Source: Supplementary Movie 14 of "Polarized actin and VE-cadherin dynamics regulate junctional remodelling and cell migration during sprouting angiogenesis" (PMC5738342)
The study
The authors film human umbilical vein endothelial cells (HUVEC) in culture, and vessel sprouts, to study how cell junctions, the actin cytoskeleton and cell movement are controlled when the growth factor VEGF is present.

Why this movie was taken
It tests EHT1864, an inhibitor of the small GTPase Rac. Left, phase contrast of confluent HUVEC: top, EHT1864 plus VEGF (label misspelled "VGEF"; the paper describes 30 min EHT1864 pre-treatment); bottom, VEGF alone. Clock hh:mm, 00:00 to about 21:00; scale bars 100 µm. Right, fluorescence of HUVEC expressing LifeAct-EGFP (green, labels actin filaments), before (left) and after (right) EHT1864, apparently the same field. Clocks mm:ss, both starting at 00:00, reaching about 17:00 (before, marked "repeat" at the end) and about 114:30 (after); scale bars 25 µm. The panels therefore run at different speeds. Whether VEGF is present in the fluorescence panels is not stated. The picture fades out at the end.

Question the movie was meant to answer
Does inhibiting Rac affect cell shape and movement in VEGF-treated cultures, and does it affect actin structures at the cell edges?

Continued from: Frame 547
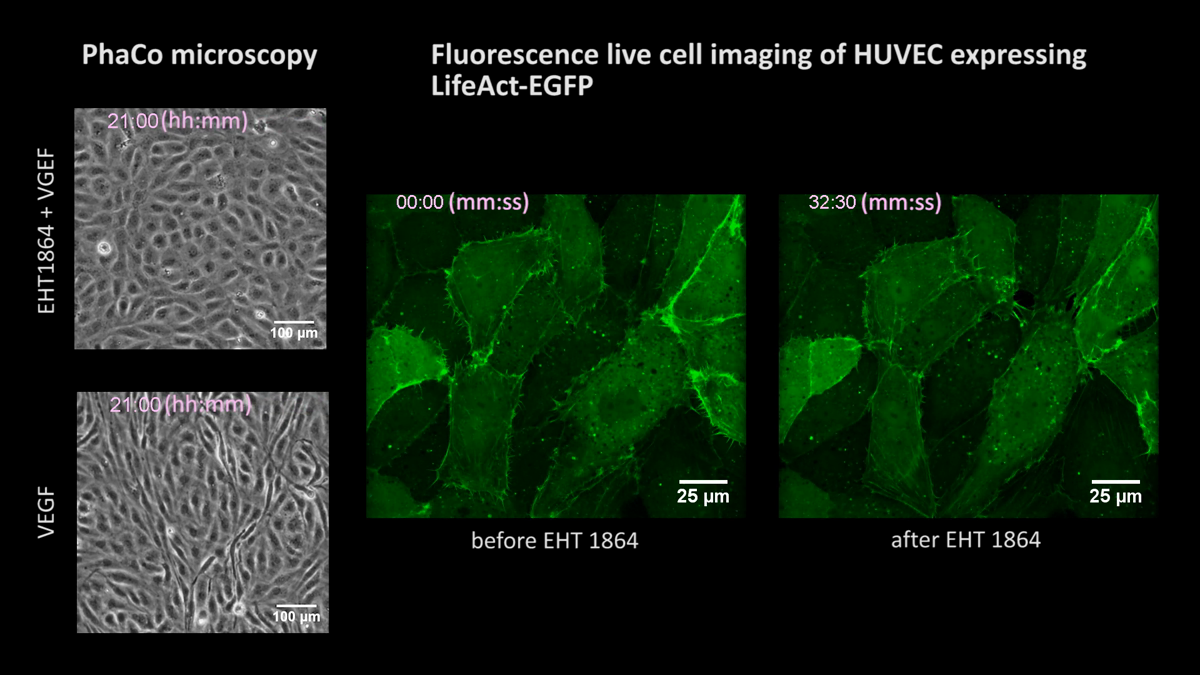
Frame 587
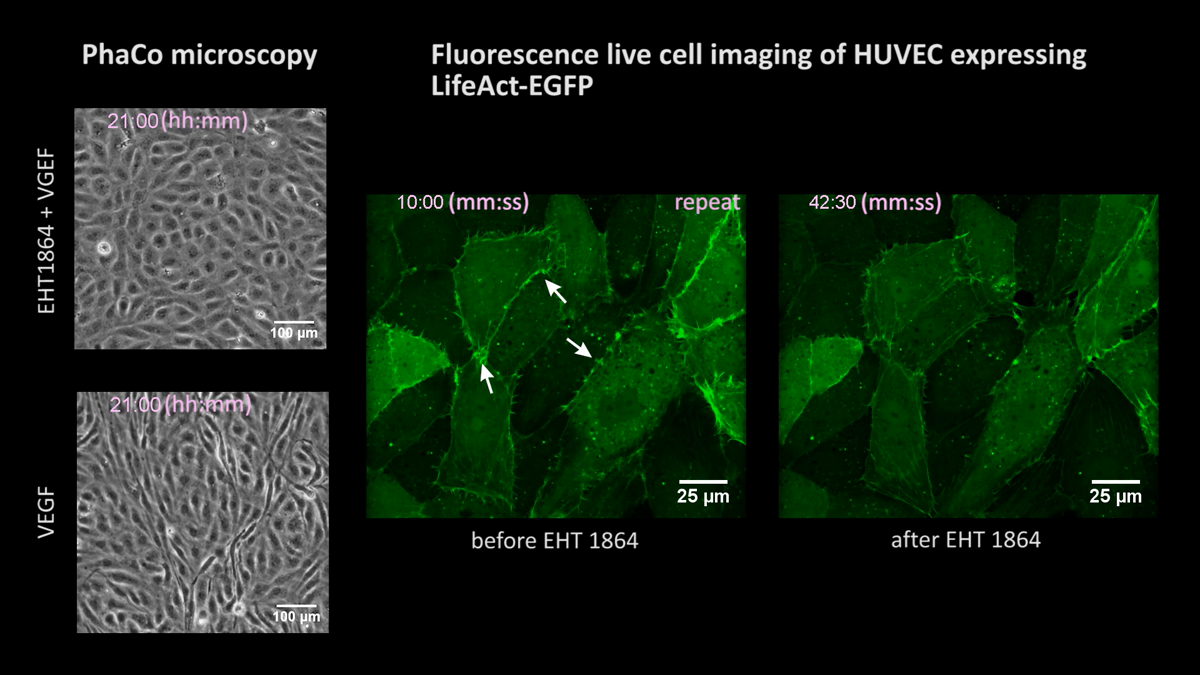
Before EHT1864, HUVEC renew junctional actin in small bursts at separate points along a contact, and the arrows now mark three such sites. Between the upper cell and its neighbour, a small actin-outlined lobe becomes clearer by 08:30–10:00. At the upper cell's lower tip, the actin cluster changes form within minutes while staying attached to the contact. Along the large central cell's upper border, compact actin clumps appear and fade at different places, and the dense knot at its right-hand junction loosens early. The lobe is probably a small junctional lamellipodium, driven by Rac and Arp2/3 and overlapping the neighbour; the clumps could equally be small ruffles or retracting protrusions.

After EHT1864, the matching borders show no comparable lobes from 32:30 to 42:30, and spikes persist on the upper cell. The right-hand band dims together with the cell bodies, so this fall is not further actin loss there. The larger dark spaces remain open with strands across or beside them, and a new, very small opening appears at the large central cell's right-hand junction from about 37:00. Surviving filopodia-like actin has therefore not resealed the main gaps, and contacts can still come apart.

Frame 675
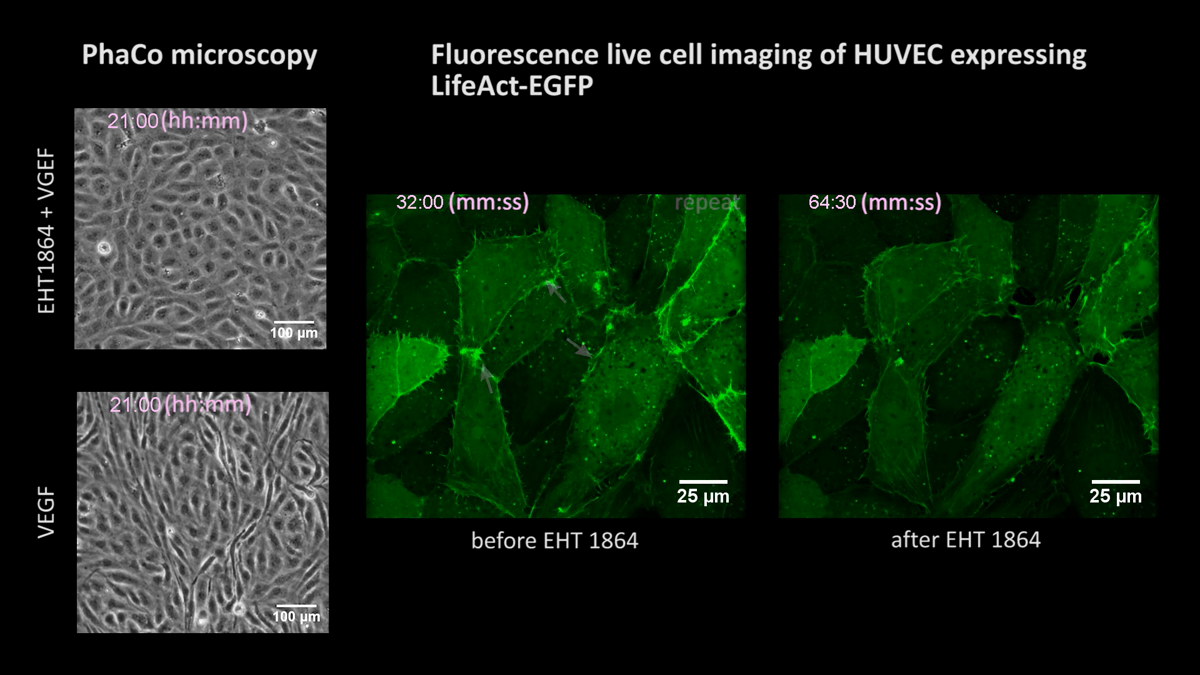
Before EHT1864, HUVEC again turn over actin at the marked contacts within minutes. Small clumps stud the large central cell's left border around 21:00 and are largely gone by 28:30, while the cluster at the upper cell's lower tip condenses into a bright, compact knot by 32:00. Short-lived Rac-driven protrusions probably make and release overlaps here, and myosin may help tighten the knot.

After EHT1864, the opening at the large central cell's right-hand junction grows from about 5 to over 20 µm² by 64:30, the slit beside the bright right-hand cell widens, and the largest space stays open. Neighbours are probably being pulled apart under contractile tension without enough protrusion to refill the contacts; the strands could be retraction fibres or filopodia-like bridges.

Rac loss does not abolish all edge remodelling. Irregular, patchy actin now sits inside the bright right-hand contact, which could be residual protrusion or collapsing edge actin. The upper cell's left margin has also become a thin, spike-fringed rim several micrometres wide, beyond an older actin line. In other work, Rac-deficient fibroblasts spread in a similar way, by filopodia followed by veils of cytoplasm between them (PMC3817791). Because the recordings are sequential, time in culture or light exposure could also contribute to the later gaps.

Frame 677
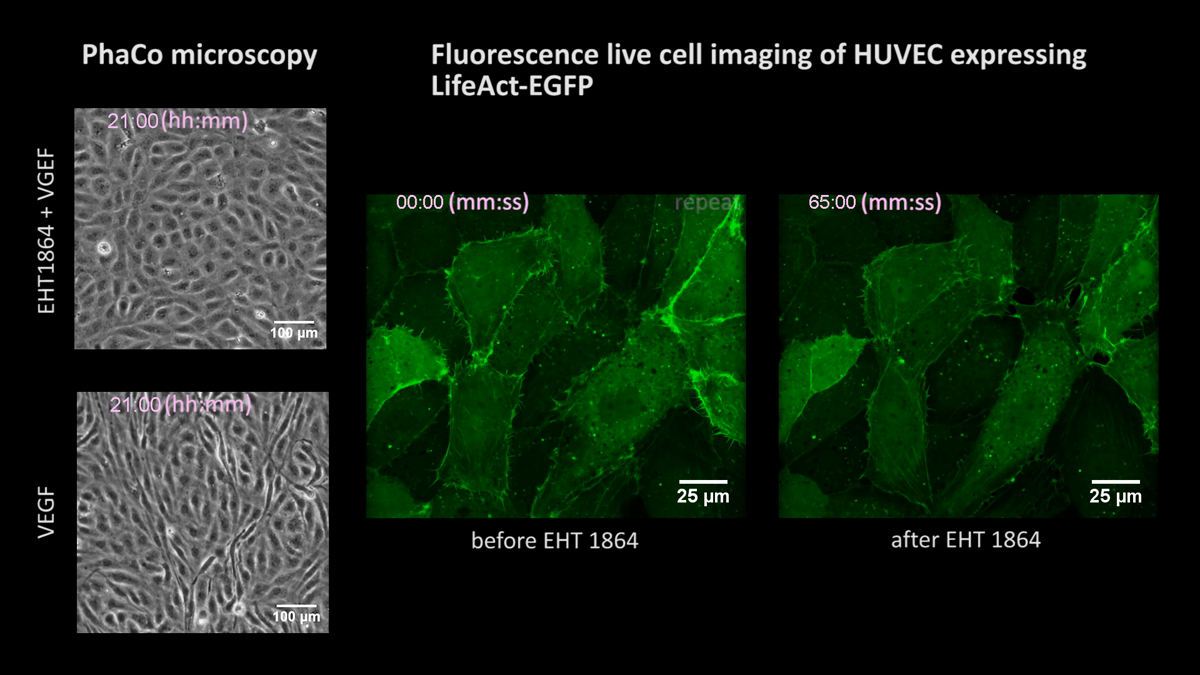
After EHT1864, HUVEC show no clear change in the 30 seconds from 64:30 to 65:00: the dark spaces above the large central cell, beside the bright right-hand cell and at the right-hand junction all stay open, with thin actin strands near them. They are therefore stable on this timescale, neither rapidly tearing nor resealing.

The jump before EHT1864 is another replay. It shows that the large central cell was broad and fringed with spikes at 00:00 but already slimmer, with a smoother left border, at 32:00, so its narrowing began before the drug and is not a sign of Rac loss. The gaps remain better evidence. Before treatment, actin-rich contacts occupied the right-hand junction, and the dark patch that opened above this cell at about 06:00 was covered again by 14:00. Untreated neighbours could probably restore contact while this cell changed shape, plausibly through Rac-driven overlaps, whereas after EHT1864 similar reshaping leaves openings.

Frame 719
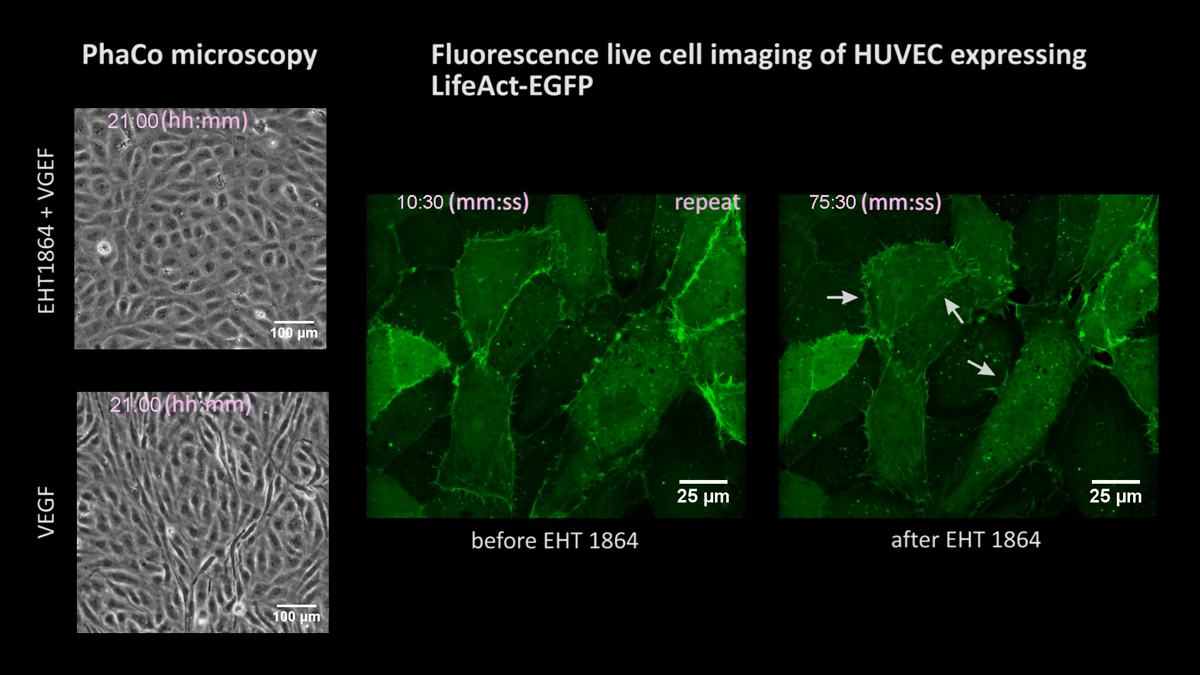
After EHT1864, HUVEC still make thin, spike-like protrusions but no quick, broad junctional lobes, so Rac inhibition seems to change the type of edge protrusion rather than stop actin assembly. From about 70:00 the upper cell's left border becomes more densely fringed, and by 75:30 short spikes also line its right-hand contact and project from the large central cell's left border. The arrows mark these three sites. The spikes are probably filopodia built from bundled, unbranched actin; in other cells, these form without Rac (PMC3817791). Some could instead be retraction fibres, and slightly better focus could exaggerate their increase.

The openings do not reseal. The one at the right-hand junction nearly doubles, from about 23 µm² at 65:00 to about 40 µm² by 69:00, and stays close to that size at 75:30, while the largest space holds near 75 µm². Above the dim cell in the middle of the field, the neighbours' margin begins to draw back from about 68:00 and becomes scalloped between spikes, which looks like retraction that leaves fibres behind. Spikes therefore do not prevent contacts from withdrawing. The pre-drug panel only replays turnover already described.

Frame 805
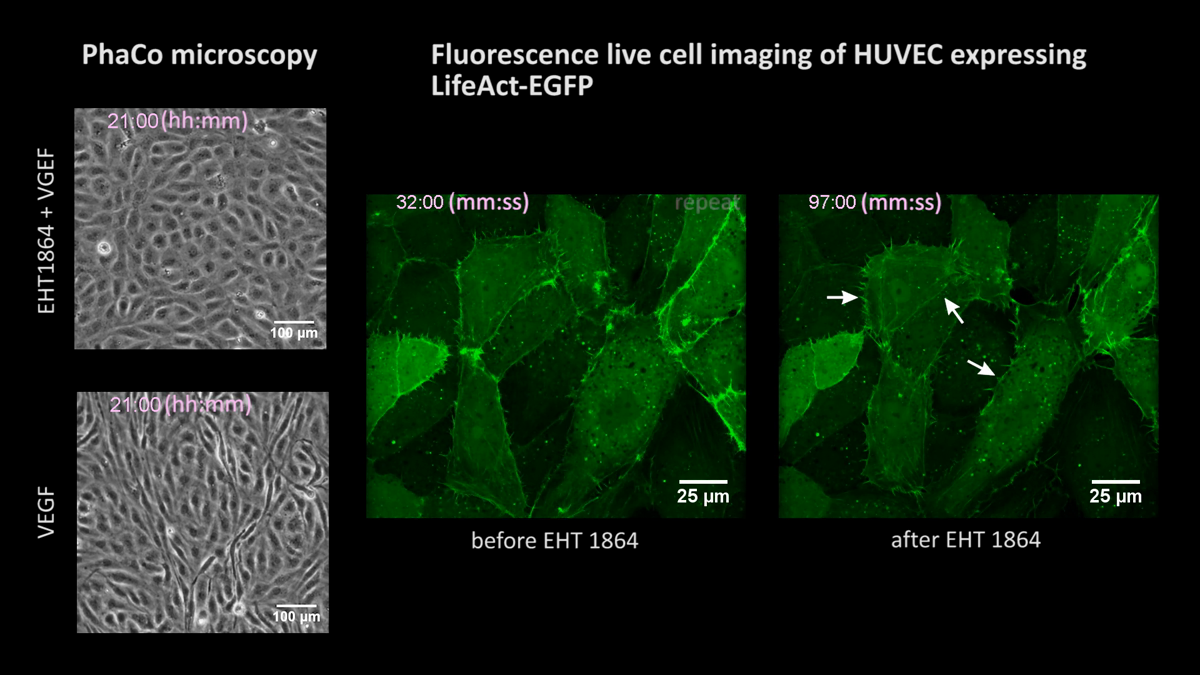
After EHT1864, HUVEC keep a spike-dominated edge for another 21 minutes, so the change described at 75:30 was not a brief burst. By 97:00 dense short spikes fringe the upper cell's left and top borders, and more project from the large central cell's upper left border and lower right flank. The upper cell's thin left rim widens slowly behind its spikes, and no quick, broad junctional lobe appears. With Rac held inactive, the cells probably still bundle unbranched actin into filopodia and creep forward between them, but make too little branched actin for a true lamellipodium.

Elsewhere edges withdraw. The neighbours' margin above the dim middle cell draws back by several micrometres, leaving arcs with spikes or retraction fibres between them, although the dim cell spreading underneath would look similar. The largest dark space stays open. The opening at the right-hand junction narrows to about half its size between 88:00 and 97:00, as a pale sheet fills its lower side behind an actin arc. Partial covering is therefore still possible, but it takes many minutes and remains incomplete.

The replay before EHT1864 shows the contrast: in a similar period, the right-hand contact forms and loses a broad actin mesh.

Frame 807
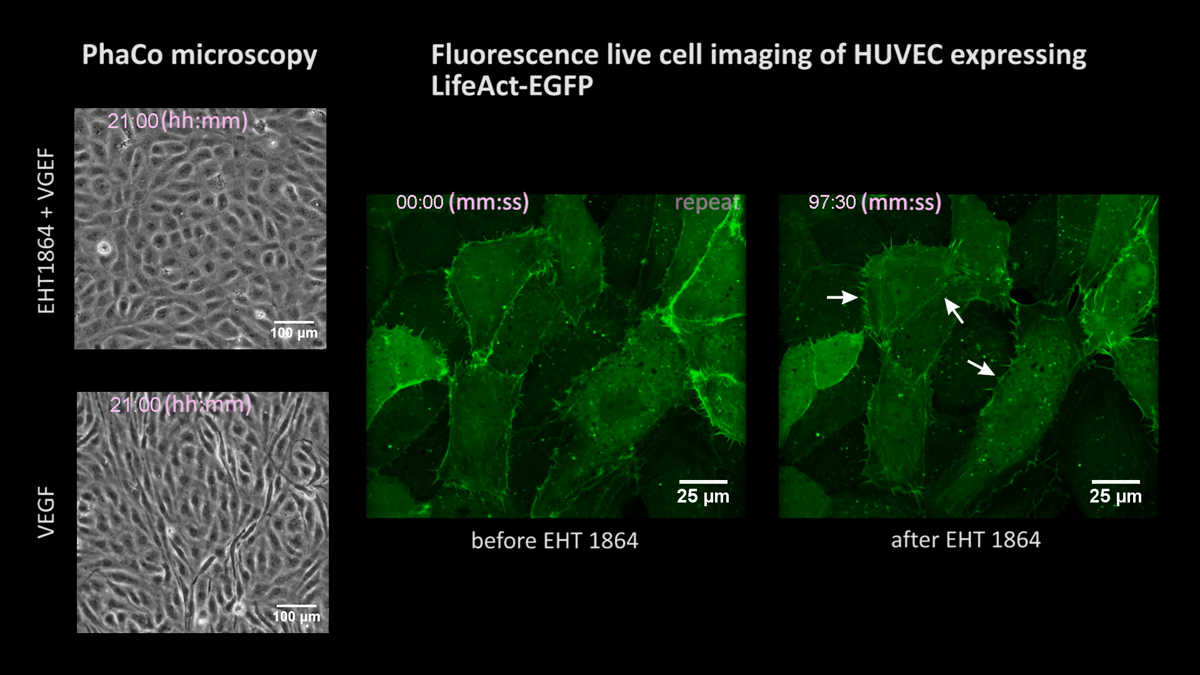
After EHT1864, HUVEC show no clear change from 97:00 to 97:30: short spikes still fringe the upper and large central cells, and the dark spaces at the central cell's upper end stay open. The actin-supported edges and the gaps are therefore stable over half a minute, as they were at 65:00.

The jump before EHT1864 is another replay, but it qualifies my last two notes. At 00:00, untreated cells already carry dense spikes along the upper cell's left and top borders and around the lower central cell, and many of these have gone from the upper cell's left border by 32:00. Spike density thus rises and falls without the drug, so the late spikes alone do not show a switch caused by Rac loss. The stronger evidence is that spikes persist while broad actin patches are scarce and gaps stay open, probably because filopodia-like bundles cannot replace Rac-driven branched protrusions in covering a contact.

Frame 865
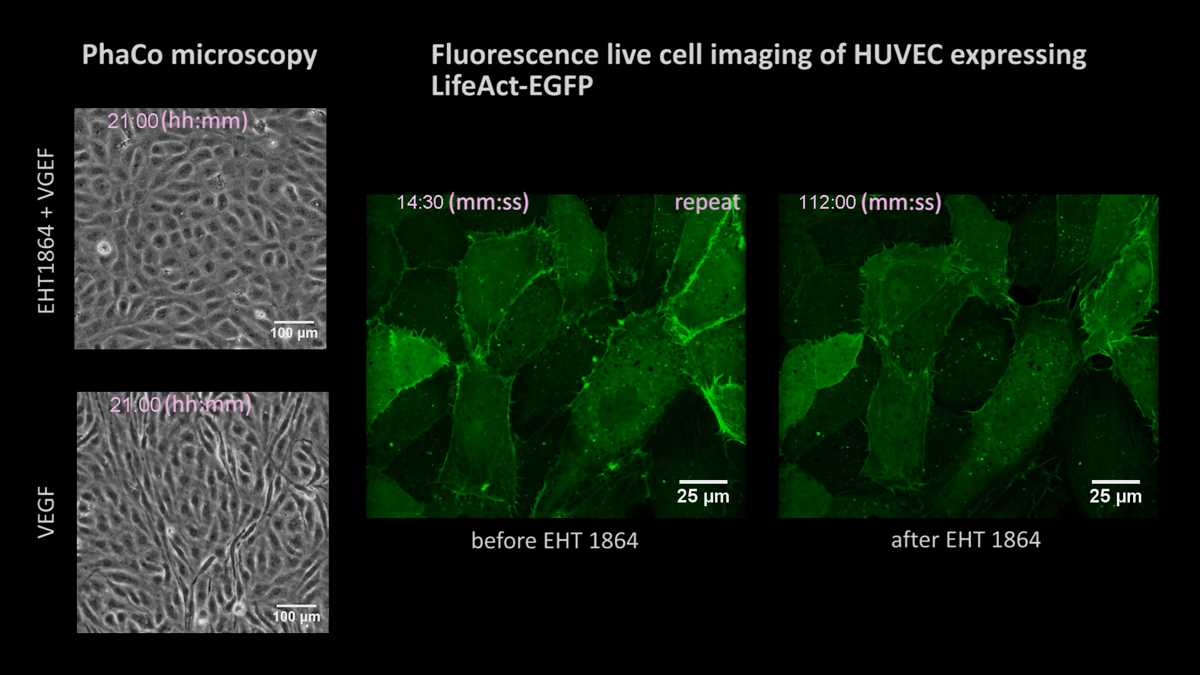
After EHT1864, HUVEC keep rearranging their spikes and gaps without building a quick, broad junctional lobe. From 97:30 to 112:00 the spikes thin out along the upper cell's left border and the central cell's left flank, while a cluster persists at the upper cell's top right contact. Late dimming may hide some fine spikes. These protrusions therefore still turn over, as expected of filopodia, although some could be retraction fibres being lost. Behind its spikes, the upper cell's top margin forms a thin rim beyond a curved actin band, another slow, veil-like advance.

The gaps change too. The space above the large central cell widens, from about 80 to at least 110 µm² by 109:00, while the right-hand one stays at about 20–30 µm², bounded below by a pale sheet and an actin arc. A tiny dark opening also becomes clearer from about 105:00 at the upper cell's lower tip. Contacts can therefore still come apart nearly two hours after the drug while another gap is held partly covered, probably by slow shifting and contractile tension.

The pre-drug replay shows faster turnover: by 14:30 the right-hand contact has formed and lost a small actin cluster.

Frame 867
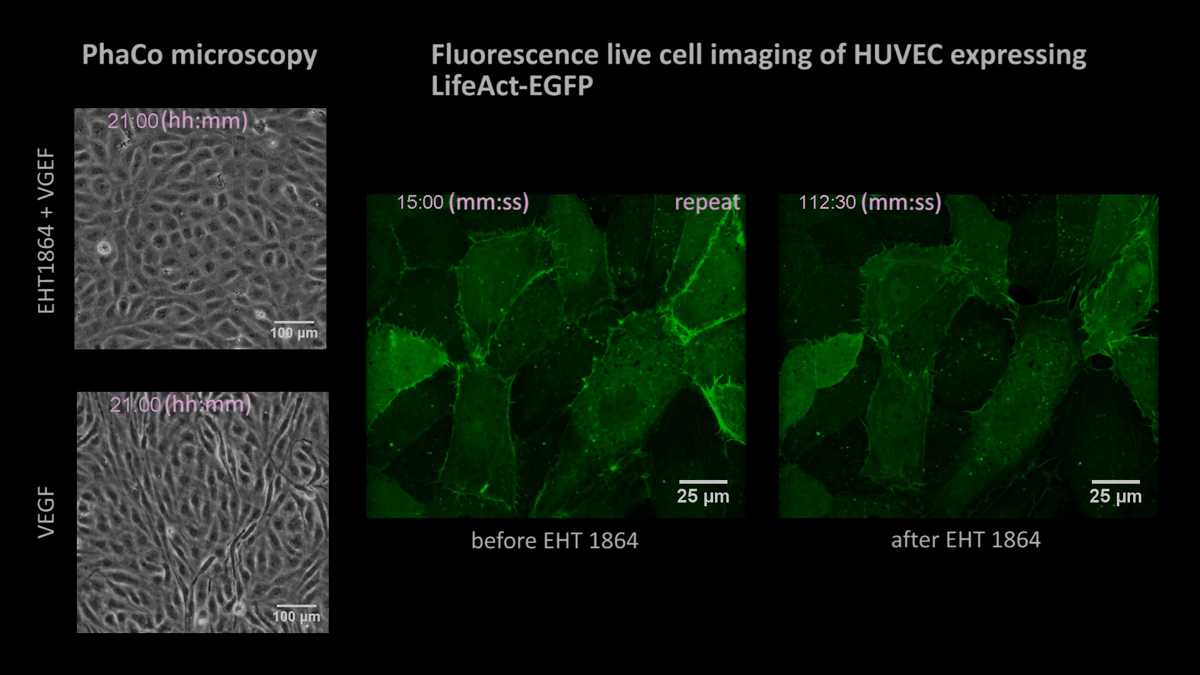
HUVEC show no clear change over these 30 seconds, either in the replayed recording before EHT1864 or from 112:00 to 112:30 after it. The small drop in LifeAct-EGFP brightness is not actin loss, because the whole picture, including the stopped phase-contrast sheets, is starting to fade out.

After EHT1864, the widened space above the large central cell and the partly covered hole at its right-hand junction both stay open, and the spike cluster at the upper cell's top right contact persists. The changes in gap size described at 112:00 are therefore slow, over many minutes. This fits gradual cell shifting or tension better than a fast protrusion sweeping across a gap, although 30 seconds cannot exclude a brief protrusion at another time. Surviving spikes and a mostly intact sheet suggest that Rac inhibition leaves some actin assembly and adhesion working.

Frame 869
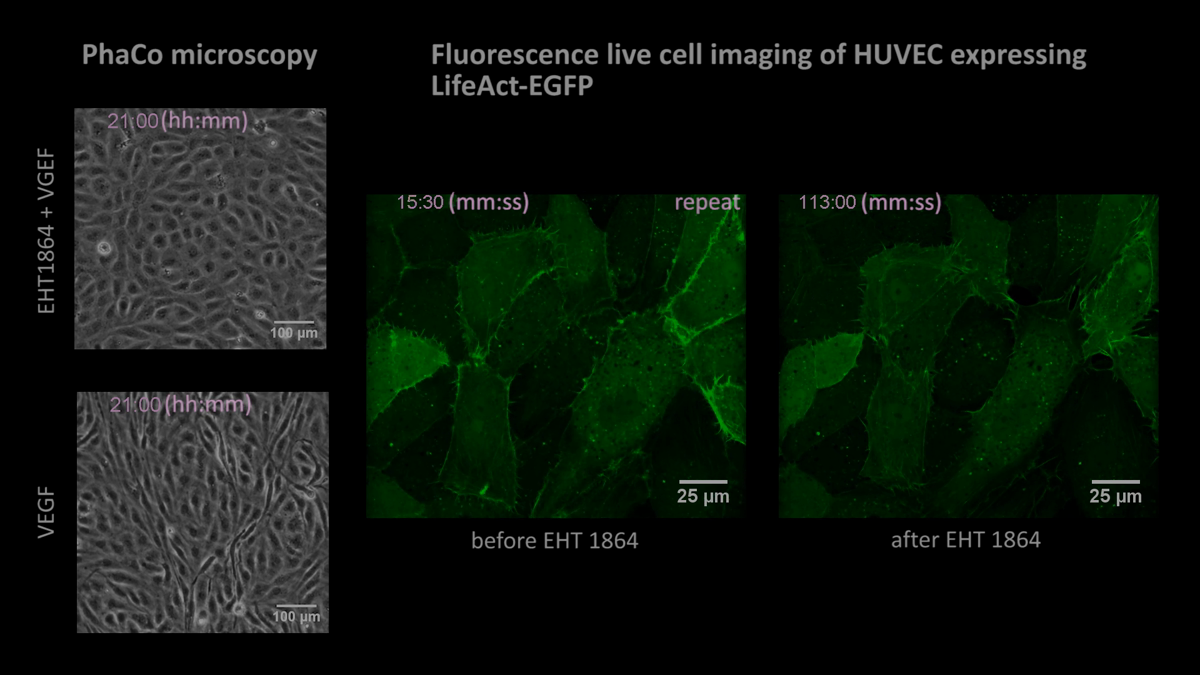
HUVEC show no clear change in the 30 seconds from 112:30 to 113:00 after EHT1864. Both openings beside the large central cell remain, and short actin spikes still fringe the upper cell's top right contact. The further drop in LifeAct-EGFP brightness is the fade-out of the whole picture, not actin loss.

Nearly two hours into the post-drug recording, these cells still hold a mostly joined sheet with actin at their borders. Rac inhibition therefore has not caused general actin collapse or loss of adhesion. The lasting gaps are probably a local failure to cover contacts with broad, branched-actin protrusions. With no vehicle-treated recording of equal length and no washout shown, time in culture or light exposure could still contribute. The stopped phase-contrast sheets and the pre-drug replay add nothing new.

